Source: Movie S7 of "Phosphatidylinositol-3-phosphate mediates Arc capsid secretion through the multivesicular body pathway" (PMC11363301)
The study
Arc is a neuronal protein that resembles viral Gag proteins, forms virus-like capsids and carries RNA between cells. The authors express tagged Arc in cultured mammalian cells and use imaging, biochemistry and genetics to ask where in the cell it assembles and by what route it leaves.

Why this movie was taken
It is one of a set of two-colour live movies in which Arc is filmed together with a different marker of the endosomal system each time. Here live HEK293T cells (human) co-express HaloArc (mouse Arc fused to HaloTag, labelled with 200 nM JF549 ligand; magenta) and EGFP-Rab7 (green; marker of late endosomes and multivesicular bodies). Single merged panel, HILO (inclined light sheet) microscopy. The printed clock runs from 0 to 99 sec; the file has 1000 frames. The exact frame interval is not stated for this movie. Scale bar probably 5 µm (value given for the related figure, not for the movie).

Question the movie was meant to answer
How are the HaloArc and Rab7 signals positioned relative to each other, and how does each move over time?

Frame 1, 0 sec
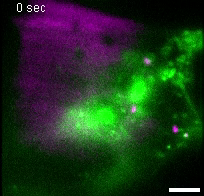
HaloArc and Rab7 let us ask whether assembled Arc travels with late endosomes. Arc descends from a retrotransposon Gag and can self-assemble into RNA-carrying capsids; it could leave by budding at the plasma membrane or by way of endosomes. Rab7 cycles between a cytosolic pool and late endosomal membranes, where it recruits effectors that link to dynein or kinesin and promotes fusion with lysosomes. Multivesicular bodies can instead fuse with the plasma membrane and release their internal vesicles. If Arc sits on or in these organelles, the two signals should move together; chance overlap should separate.

At the start, Arc exists in two states. One broad region is filled with diffuse, probably cytosolic HaloArc, interrupted by dark spots that are likely organelles excluding it. Elsewhere, where diffuse Arc is faint, it is concentrated in four compact puncta. A capsid of tens of nanometres is far below optical resolution, so each could hold many Arc molecules. Rab7 marks small vesicles, clustered compartments and two dense masses, possibly crowded or out-of-focus endosomes. Rab7 peaks clearly on one peripheral Arc spot and partly overlaps the upper one, which touches a Rab7 compartment. The central punctum sits in bright Rab7 haze with hardly a peak of its own, and the brightest, Arc-rich peripheral punctum shows little Rab7. Overlap in one frame cannot establish shared membranes.

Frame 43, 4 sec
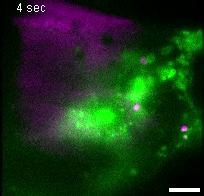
The cell begins carrying one Arc punctum in a directed run. The brightest peripheral punctum, the one with little Rab7, stays nearly still for about two seconds, then travels about 1.4 µm at roughly 0.7 µm/s (if the bar is 5 µm), stopping just beside its Rab7-positive neighbour, which hardly moves. Pause then fast, near-straight travel suits a motor pulling cargo on microtubules better than free diffusion, so this Arc is probably attached to or inside a membrane carrier, although no tracks or motors are labelled. As it runs, a Rab7 signal weaker than that of nearby vesicles appears along its edge facing the neighbour; it could be on the carrier, or on a Rab7 body it has reached.

The punctum beside the dense Rab7 mass shifts about 0.6 µm in the first two seconds, then settles. It lies in bright Rab7 haze without a clear Rab7 peak of its own, so its pale look does not by itself show association. The upper punctum drifts about 0.7 µm and dims, probably leaving focus, while a Rab7 compartment now lies beside it. Diffuse Arc stays in place. Arc puncta therefore move independently, and their closeness does not yet show fusion or transfer.

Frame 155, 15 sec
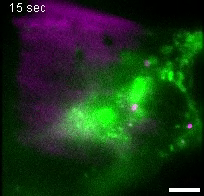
The cell now pulls apart the two peripheral Arc puncta that had come close, so their meeting was a passing approach, not fusion. The Arc-rich punctum creeps about 1 µm outward, with one short step near 8–9 sec. The Rab7-positive one moves a similar distance the other way, somewhat more in the second half, and dims near 13 sec, ending on a broader Rab7 compartment; it may have docked there or left best focus. Gaps of roughly 1.3 then 2.9 µm, and steps at different times, suggest separate carriers or tethers. The Rab7 signal beside the Arc-rich punctum lasts until about 7 sec and is gone by 8–10 sec, while its Arc stays bright. A passing Rab7 neighbour explains that better than Rab7 on its own carrier, so it may ride another membrane.

The upper Arc punctum and its adjacent Rab7 compartment drift the same way while the dense Rab7 mass stays put, which hints at attachment. The central punctum slides back about 0.5 µm by 8 sec and then barely moves; a Rab7 body lies next to it, but Rab7 does not peak on the Arc. Nearby peripheral endosomes loosen from a compact cluster into separate bodies, by regrouping or fission. Diffuse Arc is unchanged.

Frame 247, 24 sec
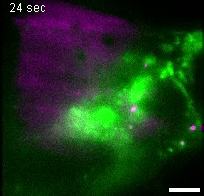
The cell keeps the upper Arc punctum beside its Rab7 compartment without merging the two. Arc shifts from the compartment's side to just beneath it as the Rab7 body moves about 0.5 µm, yet their centres stay roughly 1 µm apart. Persistent contact with a changing angle would fit Arc attached to the organelle's surface, or a separate vesicle tethered to it; neighbours sharing a track remain possible. This Arc brightens near 20 sec, then dims and shrinks, more likely passing through focus than assembling and disassembling.

The peripheral Rab7-positive punctum hardly moves but regains Arc signal at the centre of its compartment, so its earlier dimming was probably focus, and the association holds. Its Arc-rich neighbour creeps another 0.6 µm or so outward, mostly after 20 sec, and now overlaps a weak Rab7 signal near the cell edge, about half as strong as on a nearby small vesicle. Another Arc punctum reaches the edge of the view around 18 sec, where its Rab7 cannot be judged. The central punctum stays put, beside a Rab7 body rather than on it.

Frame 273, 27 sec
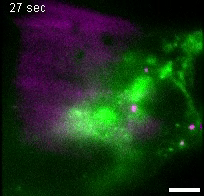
The cell now parts the upper Arc punctum from the Rab7 compartment it had accompanied. Arc moves about 0.7 µm toward the dense Rab7 mass, mostly within the first second, then nearly stops, while the Rab7 body shifts only slightly the other way. Their centres go from roughly 0.9 to 1.8 µm apart, leaving a visible gap, so the stable surface attachment suggested earlier now looks unlikely. A tether that let go, or two separate carriers sharing a path for a while, fits better. The short, quick step would suit a motor-driven carrier, though one step cannot exclude confined diffusion.

The central punctum turns or changes shape in place, still beside a Rab7 body and not on it, and the peripheral Rab7-positive punctum holds its position and overlap. The Arc-rich neighbour shifts little and keeps its weak Rab7 signal, which could be its own or that of the Rab7-rich cell edge it now lies in. A small Rab7 vesicle without evident Arc comes back into view beside it around 25 sec, having been seen there on and off since about 8 sec, probably by moving in and out of focus.

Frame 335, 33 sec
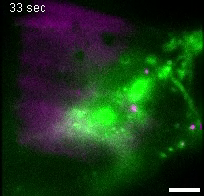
The cell now holds its Arc puncta almost still, so the upper punctum's last quick step led to a pause rather than a longer run. This Arc shifts only about 0.2 µm in six seconds and stays about 2 µm from its former Rab7 neighbour, showing that their separation lasts. Intermittent motion fits carriers that switch between motor-driven travel and tethering.

The central Arc punctum stays beside a Rab7 body, in a slight dip of the Rab7 haze, so the haze and not its own Rab7 probably gives it the pale look. At the periphery, the Rab7-positive punctum ends as pale Arc within a broader Rab7 rim, which would suit Arc inside or against a late endosome, though resolution cannot tell these apart. The Arc-rich neighbour remains mostly Arc.

Above the dense masses, a hazy Rab7 body sharpens into a ring, as expected for Rab7 on an organelle's limiting membrane. Small Rab7 vesicles also sharpen while diffuse Arc fades centrally and extends at its lower edge, so the cell probably shifted slightly relative to focus. A faint Arc punctum persists within the diffuse region without clear Rab7.

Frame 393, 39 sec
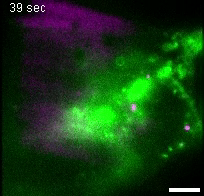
The cell now reverses the Arc-rich peripheral punctum, which runs into a small Rab7 vesicle. After creeping outward earlier, Arc moves about 1.3 µm back toward the cell interior by 37 sec, covering half of that in about one second. The vesicle, which had waited on the inner side, meets it near 36 sec; their signals then overlap until about 39 sec, as Arc returns outward by roughly 0.5 µm. Run, pause and reversal would suit a carrier engaging opposing motors, which alone can reverse vesicles in a purified system [PMC10662051]. The overlap could be a brief tether or only crossing paths.

The upper Arc punctum resumes its approach to the dense Rab7 mass, moving about 0.8 µm, mostly in the first three seconds, and slows at its edge. It also pales, but glare from the mass makes docking or acquired Rab7 impossible to judge. Meanwhile, the Rab7 ring travels about 0.8 µm with no evident Arc, so late endosomes also move independently of Arc.

The central punctum elongates in place, still beside Rab7 and not on it. The peripheral Rab7-positive punctum stays put as its Arc dims. Diffuse Arc fades centrally but not at its upper edge, favouring a focus shift over uniform bleaching.

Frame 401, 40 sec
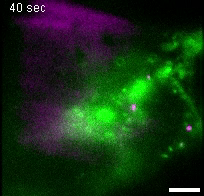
The cell now separates the Arc-rich peripheral punctum from the small Rab7 vesicle it had met. Arc moves about 0.3 µm further outward, mostly in the first half second, while a Rab7 vesicle, probably the same one, stays behind on its inner side nearly 1 µm away. A meeting of a few seconds with no shared travel afterwards suits passing contact better than fusion, though a weak Rab7 signal remains on or near the Arc. The peripheral Rab7-positive punctum stays in place and keeps its overlap; the central one stays in place beside Rab7.

Rab7 signal weakens across the dense masses and the distant clusters alike within a second, and the faint cytosolic haze dims with them. Synchronous release of Rab7 from so many membranes would have raised the cytosol, so a flicker of illumination fits better. With less glare, the upper Arc punctum stands out as a separate, nearly stationary spot at the rim of its dense Rab7 mass. Arc has therefore not visibly merged into the mass, but its pale tint still cannot separate Rab7 on its own carrier from background haze.

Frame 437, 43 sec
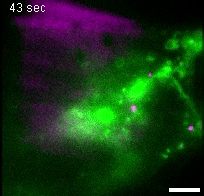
The cell now moves the upper Arc punctum off the rim of the dense Rab7 mass, about 0.4 µm toward the next Rab7 compartment, in small steps mostly done by 42 sec. This Arc loses its pale tint as it clears the mass, so much of the tint was probably haze rather than Rab7 on its carrier. Its visit looks like passing contact rather than delivery, though it has not reached the next compartment.

The Arc-rich peripheral punctum creeps another 0.3 µm outward, leaving the small Rab7 vesicle more than 1 µm behind, so their separation lasts. The peripheral Rab7-positive punctum barely moves and keeps its overlap, and the central one barely moves beside Rab7. The two Arc behaviours persist: one punctum stays with Rab7 while others meet it and move on. A small peripheral Rab7 vesicle shifts toward its neighbour with no evident Arc, and Arc reappears at the edge of the view.

The dense masses regain much of their Rab7 signal within half a second, which supports a focus or illumination flicker over Rab7 release.

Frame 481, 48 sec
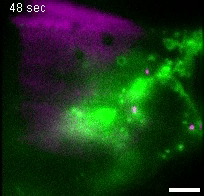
The cell moves the upper Arc punctum about 0.7 µm away from both the dense Rab7 mass and the next Rab7 compartment. Most of this happens in the first one to two seconds, then it nearly stops in a clear gap, staying almost purely Arc. My earlier reading that it was heading for that compartment was wrong. This burst and pause without a Rab7 partner strengthen the case for a carrier with little or no Rab7.

The central Arc punctum shifts about 0.3 µm near 45 sec, dims a little and stays among Rab7 bodies without matching any of them. The peripheral Rab7-positive body also stays, but its Arc tint fades; bleaching or focus is likelier than Arc leaving. The Arc-rich neighbour shifts only about 0.2 µm.

Near 46 sec, a bulge appears on the thin Rab7 strand and persists. It may be an endosome entering or a tubule swelling, and carries no evident Arc. The Rab7 ring and a dark, Arc-excluding body both sharpen, so focus probably shifted; that body lacks a Rab7 rim, so it is probably not a Rab7-coated endosome.

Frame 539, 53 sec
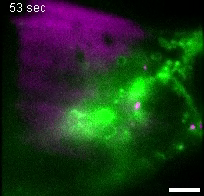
The cell now moves the central Arc punctum, which had hardly moved since about 8 sec. After staying still until about 50 sec, it brightens and travels roughly 0.8 µm toward the dense Rab7 mass above it, fastest in the last second or two. A Rab7 body lies just beneath it, but Rab7 does not peak on the Arc itself. That would suit Arc on its own carrier that has engaged a motor or been released from a tether; the nearby Rab7 also regroups, so shared transport with that body is possible but unproven. The brightening is probably focus.

The upper Arc punctum drifts about 0.7 µm further from the mass without Rab7, shrinking and dimming as if leaving focus. The Arc-rich peripheral punctum barely moves.

Two small peripheral Rab7 vesicles meet near 50 sec and become one dim, elongated body. Rab7 promotes such fusion in other work, but close packing or defocus could look the same. Above the dense masses, another Rab7 body, probably the upper punctum's former neighbour, resolves into a ring and shifts outward with no evident Arc.

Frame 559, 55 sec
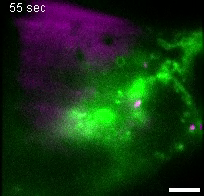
The cell keeps the central Arc punctum creeping toward the dense Rab7 mass. It covers about 0.4 µm in two seconds, close to its average speed since 51 sec, though slower than its last quick step, and tilts slightly. A steady creep with small changes of pace would suit a motor working against tethers or crowded membranes. The Rab7 body beneath spreads and dims rather than following, which weakens the idea that this body was carrying the Arc. The punctum has no clear Rab7 peak of its own, and haze from the mass probably gives it the pale look.

The upper Arc punctum drifts about another 0.3 µm away from the mass, back toward the Rab7 compartment it left earlier, still without clear Rab7. It fades further, so it is probably leaving focus. The Arc-rich peripheral punctum stays put.

A faint Arc punctum emerges within the diffuse region, also without clear Rab7. At the same time diffuse Arc fades at its lower edge and tip, and the Arc-excluding bodies sharpen, so a small focus change explains this better than new assembly. One Rab7 ring stays sharp nearby with no evident Arc.

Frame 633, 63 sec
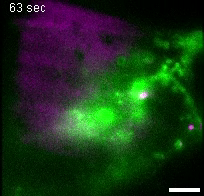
The cell now sends a second Rab7 vesicle to the peripheral Rab7-positive punctum. It leaves the side of the Arc-rich punctum near 57 sec, covers about 1.8 µm in three seconds without evident Arc, and joins its target by 62 sec. Together they form a compact, ring-like body by 63 sec with pale Arc against one side, so an apparent single endosome may be two pressed together. The Arc-rich punctum stays behind, so that vesicle was not its carrier.

The central Arc punctum keeps creeping along the side of the dense Rab7 mass, about 1.6 µm in eight seconds at a fairly steady 0.2 µm/s. Such a slow creep could be a motor working through crowded membranes or drift on a tether. Its Arc signal grows and its pale overlap strengthens, but the bright mass prevents a call on docking. The Rab7 body beneath stays behind and compacts again, so it was probably not the carrier.

The upper Arc punctum brightens and broadens until about 58 sec, so it was not simply leaving focus. It returns beside the Rab7 compartment it had left at 24–27 sec, then pales and disappears against it by 60 sec. Contact, entry or defocus could each explain this.

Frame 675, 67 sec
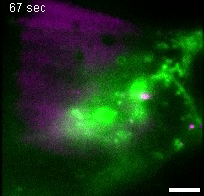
The cell's central Arc punctum has now nearly stopped creeping along the dense Rab7 mass. It moves only about 0.3 µm in four seconds and swings from tilted to flatter at the rim. Its inner end stays against the mass while the rest projects clear and looks pale, so it has not visibly merged. Some overlap may therefore be real Rab7 on its carrier, though haze still reaches it. Pivoting in place suits a tether or docking contact better than a continuing motor run.

The peripheral Rab7 ring closes into a compact body that shows separate lobes by 67 sec, which suits the newly arrived vesicle lying against the first endosome without fully fusing. The dimmer Arc stays on one side, so it remains with one part and has not spread through both. The Arc-rich neighbour barely moves, still without clear Rab7.

The upper Arc punctum does not reappear, and the Rab7 compartment where it vanished sharpens without evident Arc, which weakens the idea that Arc entered it. Diffuse Arc thins centrally as Arc-excluding bodies and a Rab7 ring sharpen, again probably focus; a faint Arc punctum persists there.

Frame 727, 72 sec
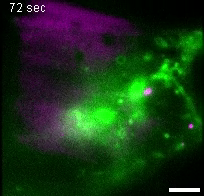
The cell now separates much of the peripheral Rab7 signal from its Arc. The lobed body stretches away from the Arc punctum from about 69 sec. By 72 sec a compact Rab7 vesicle without evident Arc lies nearly 3 µm off, having covered about 1 µm in the last second, fast enough to suggest motor pulling. Arc barely moves and keeps a dim Rab7 remnant beside it. Because a Rab7 vesicle joined this body only about ten seconds earlier, the simplest reading is that the visitor leaves again, so two endosomes touched and parted. Brief fusion followed by division cannot be excluded, but either way Arc stays with one part.

The central Arc punctum moves about 0.9 µm around the rim of the dense Rab7 mass and slightly outward. It loses much of its pale tint as it clears the mass, so haze supplied part of that overlap, although contact at the rim persists. Its lateral slide also argues against a fixed docking site.

The Arc-rich neighbour hardly shifts, still without clear Rab7.

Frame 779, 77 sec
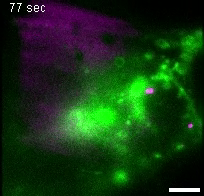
The cell now carries the departing Rab7 vesicle still farther from the Arc punctum it left, so this was a lasting separation. The vesicle runs about 1.7 µm inward in two seconds, then slows and dims, without evident Arc. That fits a motor run, probably dynein-driven, ending in a pause as it leaves focus. The Rab7 remnant beside the peripheral Arc stays and brightens while the Arc itself fades to a faint edge, so one Rab7 body keeps its Arc association while the other travels free.

Near the lower cell edge, a hazy Rab7 body sharpens and brightens from about 75 sec into a round compartment nearly 2 µm wide, again without Arc. A large late endosome moving into focus is likelier than rapid Rab7 recruitment, since it was already there as a blur.

The central Arc punctum edges only about 0.3 µm outward and flattens at the dense Rab7 mass's rim, still pale. The mass's lower arm brightens without following it. The Arc-rich punctum barely moves, still without clear Rab7.

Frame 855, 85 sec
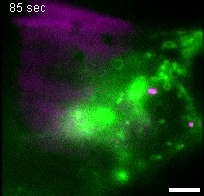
The cell now frees the central Arc punctum from the rim of the dense Rab7 mass, so their contact was reversible and not a completed fusion. Arc sits almost still until about 82 sec, then moves roughly 0.4 µm outward, opening a narrow gap. It still looks pale there, but Rab7 hardly rises above the haze at its position, and the Arc-rich peripheral punctum, which barely moves, also has a pale core. The tint may therefore come mainly from a bright Arc signal.

The peripheral Rab7 remnant stays put with faint Arc at one edge, so that association persists. It puts out a small Rab7 body near 84 sec, which moves inward without evident Arc, by budding or as a neighbour letting go. The larger vesicle that left earlier has faded and cannot be followed with certainty, while another Rab7 body that has stayed along the cell edge elongates. A distant Rab7 ring travels about 1 µm outward, mostly after 80 sec, also without Arc.

The mass's lower arm fades, other small Rab7 vesicles appear, and diffuse Arc thins centrally while strengthening at its upper edge. A shift in focus or illumination explains these together better than Rab7 release or widespread vesicle formation.

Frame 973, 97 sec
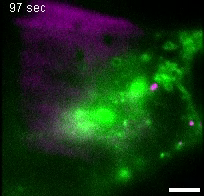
The cell moves the central Arc punctum about 0.8 µm from its earlier contact site toward the neighbouring Rab7 cluster. It pivots from flat to tilted by about 91 sec, then creeps closer to the cluster, mostly after 93 sec. Such slow motion with rotation suits a loose tether or membrane crowding better than a sustained motor run. Its pale tint mostly fades in the clear gap, and Rab7 there is no higher than around it, so its carrier probably has little Rab7. It ends close to the cluster without visible fusion.

The cluster itself pulls in a Rab7 strand that reached toward the dense mass, by membrane retraction or endosomes regrouping.

The small Rab7 body that left the peripheral remnant fades inward by about 87 sec, without Arc. The remnant stays, and Arc reappears as a distinct spot on its upper side from about 91 sec. Its earlier fading was therefore probably focus rather than Arc loss, and this association lasts. Meanwhile, the Rab7 body resident along the cell edge compacts and shifts just under 1 µm toward the remnant, without evident Arc. The Arc-rich punctum barely moves, still without clear Rab7.

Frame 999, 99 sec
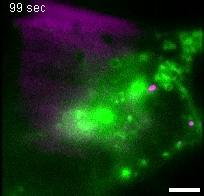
The cell ends the movie with the central Arc punctum backing away from the Rab7 cluster. It moves about 0.3 µm toward the dense Rab7 mass and flattens, so its approach was another passing encounter rather than docking, with small reversals fitting a loose tether or confined diffusion.

Rab7 vesicles remain mobile without evident Arc. One beside the dense masses moves about 1 µm in roughly two seconds, fast enough to suggest a motor, while the body resident along the cell edge drifts about 0.5 µm closer to the peripheral remnant. Near the lower cell edge, a hazy Rab7 body sharpens, probably entering focus.

The peripheral Rab7 remnant keeps Arc on its upper side, and the Arc-rich punctum stays put without clear Rab7. Over the movie, then, only this one punctum holds a convincing, lasting Rab7 association; the others mostly touch Rab7 bodies and move on, or are lost beside one. Most punctate Arc here is therefore probably outside Rab7 endosomes, though weak Rab7 cannot be excluded, and this single cell neither identifies its other carriers nor shows release.

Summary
Arc is diffuse, probably cytosolic, in one region and concentrated in a few puncta elsewhere, whereas Rab7 marks mobile late endosomes and crowded masses. The Arc-rich peripheral punctum paused, ran about 1.4 µm at roughly 0.7 µm/s by 4 sec, made an inward excursion and return by 39 sec, then mostly stayed put. It met a small Rab7 vesicle during that excursion and left it by 43 sec. Such intermittent motion suggests a carrier switching between motor transport and tethering, although neither motors nor tracks were labelled. The upper punctum accompanied a Rab7 compartment until 24 sec, separated by 27 sec, touched a dense Rab7 mass near 39 sec, then returned to the same compartment and was lost beside it by 60 sec. The central punctum stayed beside Rab7 until 50 sec, crept along the mass at about 0.2 µm/s to 63 sec, and came free by 85 sec. The peripheral Rab7-positive punctum kept some Rab7 throughout, while a second Rab7 vesicle joined it at 57–62 sec and one left at 69–77 sec. Rab7 vesicles mostly moved without evident Arc. Shifting focus or illumination explains many brightness changes, and no release was seen.

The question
The movie answers this partly. Arc and Rab7 mostly occupy separate structures that meet and part. The upper punctum leaves its Rab7 neighbour at 24–27 sec and travels alone until about 56 sec. The central one lies next to Rab7 bodies but shows no lasting Rab7 peak of its own, and clears the dense mass by 85 sec. The Arc-rich one carries at most a weak, varying Rab7 signal, strongest near 3–5 and 36–50 sec, when it lay against or among Rab7 bodies. The exception is the peripheral Rab7-positive punctum (0, 33, 72 and 99 sec): the signals coincide at first and later lie side by side. Rab7 vesicles travel alone at 57–62 and 72–77 sec. Haze, focus changes, resolution and the small number of puncta leave weak Rab7, inside-versus-surface position and the exit route unresolved. In companion movies, the brightest Arc puncta overlap CD63 or Rab5 strongly, so the weak match with Rab7 here is not a general failure to see overlap.

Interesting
1. Diffuse Arc is strong in one region, while most puncta lie among Rab7 structures where diffuse Arc is weak (0–99 sec). These could be two cells, with some puncta taken up from the Arc-rich one, one cell of uneven thickness, or uneven illumination of Arc: parts of the diffuse signal wax and wane by up to about twofold while the Rab7 masses hardly change. I am unsure. A membrane label would find the boundary; co-culturing separately transfected HaloArc and Rab7 cells would test transfer.

2. A Rab7 vesicle joins the peripheral Arc–Rab7 body at 57–62 sec and a Rab7 vesicle leaves at 69–77 sec, while Arc stays with the remnant. A visit without full fusion is the simplest reading; brief fusion and division, perhaps sorting Arc, is not excluded. Fast volumetric imaging with a lumenal dye in one endosome set would show whether contents mix.

3. The central Arc punctum gains roughly half again in Arc signal between 56 and 62 sec and looks longer until about 85 sec, pivoting while slowly moving. It could be several clustered carriers, a tubule, or a spot better in focus; growth itself is a weak inference. Super-resolution or correlative electron microscopy would resolve its structure, and nocodazole would test whether its movement needs microtubules.

